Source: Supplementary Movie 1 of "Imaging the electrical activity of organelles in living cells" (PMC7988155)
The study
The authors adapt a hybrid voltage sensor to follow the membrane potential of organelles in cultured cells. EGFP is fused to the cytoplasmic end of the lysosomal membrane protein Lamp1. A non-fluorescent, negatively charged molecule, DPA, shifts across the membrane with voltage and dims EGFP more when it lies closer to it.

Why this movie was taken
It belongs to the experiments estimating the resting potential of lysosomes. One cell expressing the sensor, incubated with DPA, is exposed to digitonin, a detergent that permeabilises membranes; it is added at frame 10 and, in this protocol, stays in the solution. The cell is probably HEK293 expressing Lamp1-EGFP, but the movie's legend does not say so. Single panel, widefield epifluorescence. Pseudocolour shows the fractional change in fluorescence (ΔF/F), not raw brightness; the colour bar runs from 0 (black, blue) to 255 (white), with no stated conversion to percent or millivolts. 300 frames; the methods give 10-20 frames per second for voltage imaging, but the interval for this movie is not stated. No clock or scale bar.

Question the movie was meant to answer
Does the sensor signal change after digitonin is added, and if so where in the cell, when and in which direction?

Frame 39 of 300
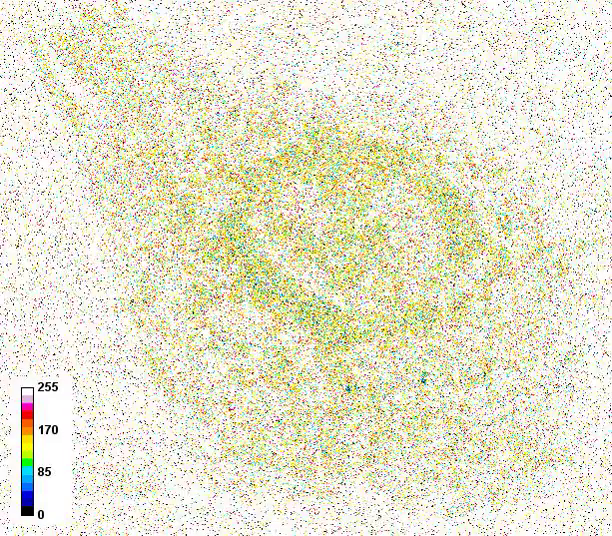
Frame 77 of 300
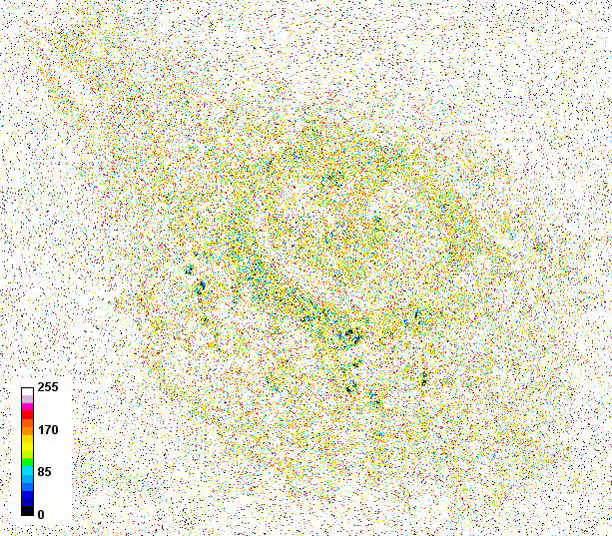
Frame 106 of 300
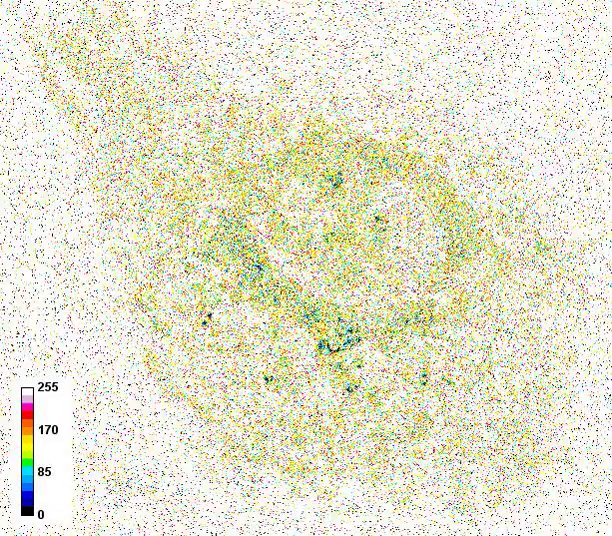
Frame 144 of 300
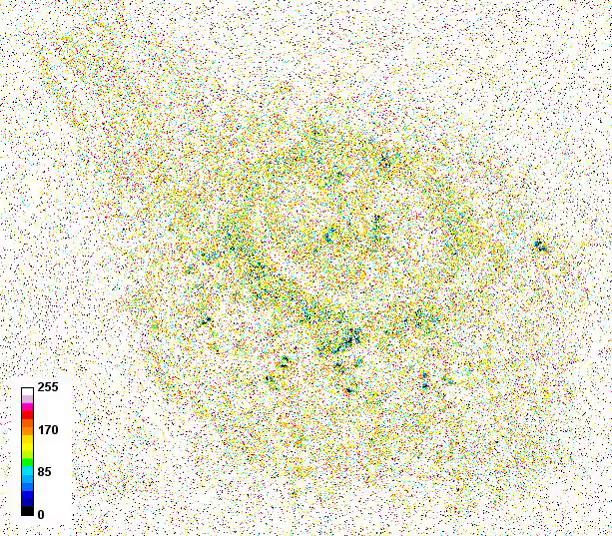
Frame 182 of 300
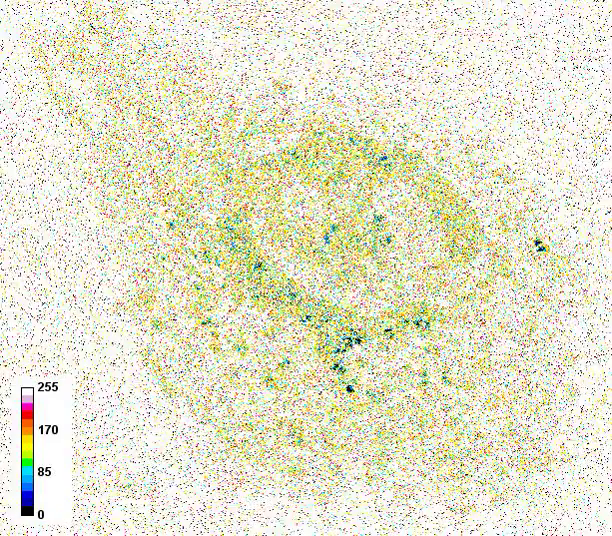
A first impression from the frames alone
Lysosomes dim one by one over almost the whole recording, although digitonin is added once and stays in the solution. Seen: two cytoplasmic spots fall from about frame 24, one side and the corner of the band from about frames 35-60, a far-peripheral site near frame 122, an extension of the chain near frame 225, and a site at the band's outer edge near frame 275. Each fall is local, and nearby membrane with sensor can stay mid-scale. Established: digitonin acts through membrane cholesterol. Inference: the delay for each organelle may reflect its cholesterol content, its access to detergent or a threshold for pore formation, so a whole-cell average would hide near step-like single-organelle events. The staggering is clear. Its cause is not, because displacement of bright lysosomes also gives staggered dark spots and a rapamycin-treated cell is noted to look similar.

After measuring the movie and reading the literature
Dark spots appear at different times, cause unknown
After digitonin, 72 small spots in one cell darken at widely different times, but most do so gradually, many partly reverse, and a rapamycin-treated cell shows the same pattern frame for frame, so the movie cannot show that lysosomes are permeabilised one by one.

What is missing comes first. The paper supplies no vehicle-only or DPA-free movie and no raw fluorescence, and neither movie states its frame interval. The cause of the staggering therefore cannot be settled here.

The staggering itself is in the pixels. In the one digitonin-treated cell, 72 spots darken, against none in a similar area of background. Half-rise times run from frame 33 to 280, with quartiles at 98, 152 and 198, and the spread persists at three detection thresholds. The far-peripheral, chain and band-edge sites named by the first reader are all recovered. Spots form where colour already suggested more sensor.

The step-like picture is not supported: only 8 of 72 rise within 25 frames, and 42 take more than 60. Many do not last: 49 of 72 fall back by more than 30% of their amplitude, beyond a simulation of monotone rises with fast noise, as do 19 of the 36 strongest. I would expect a detergent left in the bath to permeabilise a lysosome lastingly (inference). Onset is unrelated to position, so no detergent front is visible.

The rapamycin cell, without digitonin, shows 58 similar spots with onset quartiles at 120, 166 and 218. Onset and rise distributions were not distinguishable (p=0.41 and 0.48). This weakens a digitonin-specific reading but does not exclude one: it is one cell per treatment, counted in frames that may not last equally long, and rapamycin is itself reported to depolarise lysosomes.

I first favoured lysosomes moving sideways off their baseline positions. Two tests went against that. No bright arrivals were found, although injected bright discs were readily detected at full or half strength, less so at quarter strength. Neighbouring spots rise together rather than trading signal. Sideways motion survives only if the display clips or folds increases, which the failed baseline fits leave possible. Remaining explanations are asynchronous real voltage loss (35%), axial movement or defocus (30%), sideways motion (15%), and bleaching, DPA or display effects (20%). Cholesterol or detergent access is untested.

The paper partly shows the effect. Fig. 4h plots three lysosomes whose falls start at different times, while Fig. 4g shows nearly synchronous steps; Supplementary Fig. 3 plots single-lysosome traces for their size. Timing differences are not discussed in the passages read. Single-vesicle digitonin kinetics are known from giant vesicles (PMC6332127). What is left is the spread of onsets among 72 foci in one cell, and a caution that such movies need tracking and a DPA-free control before timing is interpreted.

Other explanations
1. Asynchronous real loss of lysosomal potential (35%). For: spots sit on pre-existing sensor-rich sites, no bright partners, 23 of 72 stay near peak; the paper's single-lysosome traces fall. Against: 49 of 72 reverse by >30%, unexpected if a persisting detergent permeabilises for good (partial recovery is visible in Fig. 4h K+); similar without digitonin.
2. Cholesterol, detergent access or a pore threshold sets each delay (5-10%, within rival 1). No onset gradient; nothing measures cholesterol or detergent.
3. Focus or axial movement (30%). For: dims without a bright partner, reversible, treatment-independent; no motion correction was applied. Against: foci change independently, so not a whole-field focus shift; never tested directly.
4. Sideways displacement, the first reader's rival (15%). For: reversals. Against: no whitening above noise (99.9th percentile 10.1 in cell vs 9.1 background), although injected bright discs gave W gains of 40, 22 and 11 at full, half and quarter strength, so strong arrivals would be seen and weak ones missed. No hand-over: neighbours 10-16 px apart correlate positively (0.23, 24 pairs), with 4% strongly negative vs 12% for distant pairs. Survives only if the colour scale clips or folds increases, which a check leaves open.
5. Bleaching correction, DPA drift or display (20%). For: slow growth at bright sites in both cells. Against: late, fairly quick and reversing cases.
6. Noise or compression: excluded (0 background spots; 1 in the other movie).

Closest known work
PMC7988155 (source, opened): same preparation; Fig. 4h already plots a few lysosomes with unequal starts. Left over: the onset spread of 72 foci in one cell and its presence in the rapamycin movie.
PMC6332127 (opened, passages): nearest outside paper. Digitonin on single giant vesicles, imaged every 20 s for 1 h; cholesterol-dependent, all-or-none, kinetics quantified per vesicle. Same detergent and single-membrane level; differs in being artificial and reading dye entry and collapse, not voltage.
PMC6345847 (opened, passages): heterogeneous event times of lysosomal permeabilisation per cell, not per lysosome, after nanoparticles.
PMC3500374 (abstract; opened, no digitonin passage): lysosomal cholesterol changes lysosomal stability.
PMC10990177 (opened, no matching passage): lysosome heterogeneity perspective.
The searches made found no lysosome-by-lysosome timing under digitonin.

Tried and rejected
Colour decoding to 0-255 (chroma mixing). Gaussian noise fit (fails at baseline). Displacement as main cause: I favoured it at first, but the bright-partner test, now with an injected positive control, and the neighbour hand-over test both came out against it. Repeated half-maximum crossings as proof of flicker: largely reproduced by noise (40 seen vs 24 expected). Dark-spot tracking: median net shift 2.2 px, upper quartile 7.5 px inside a 10 px window, could be hopping to neighbours. Common doublet orientation: near isotropic. Detergent front: no trend.

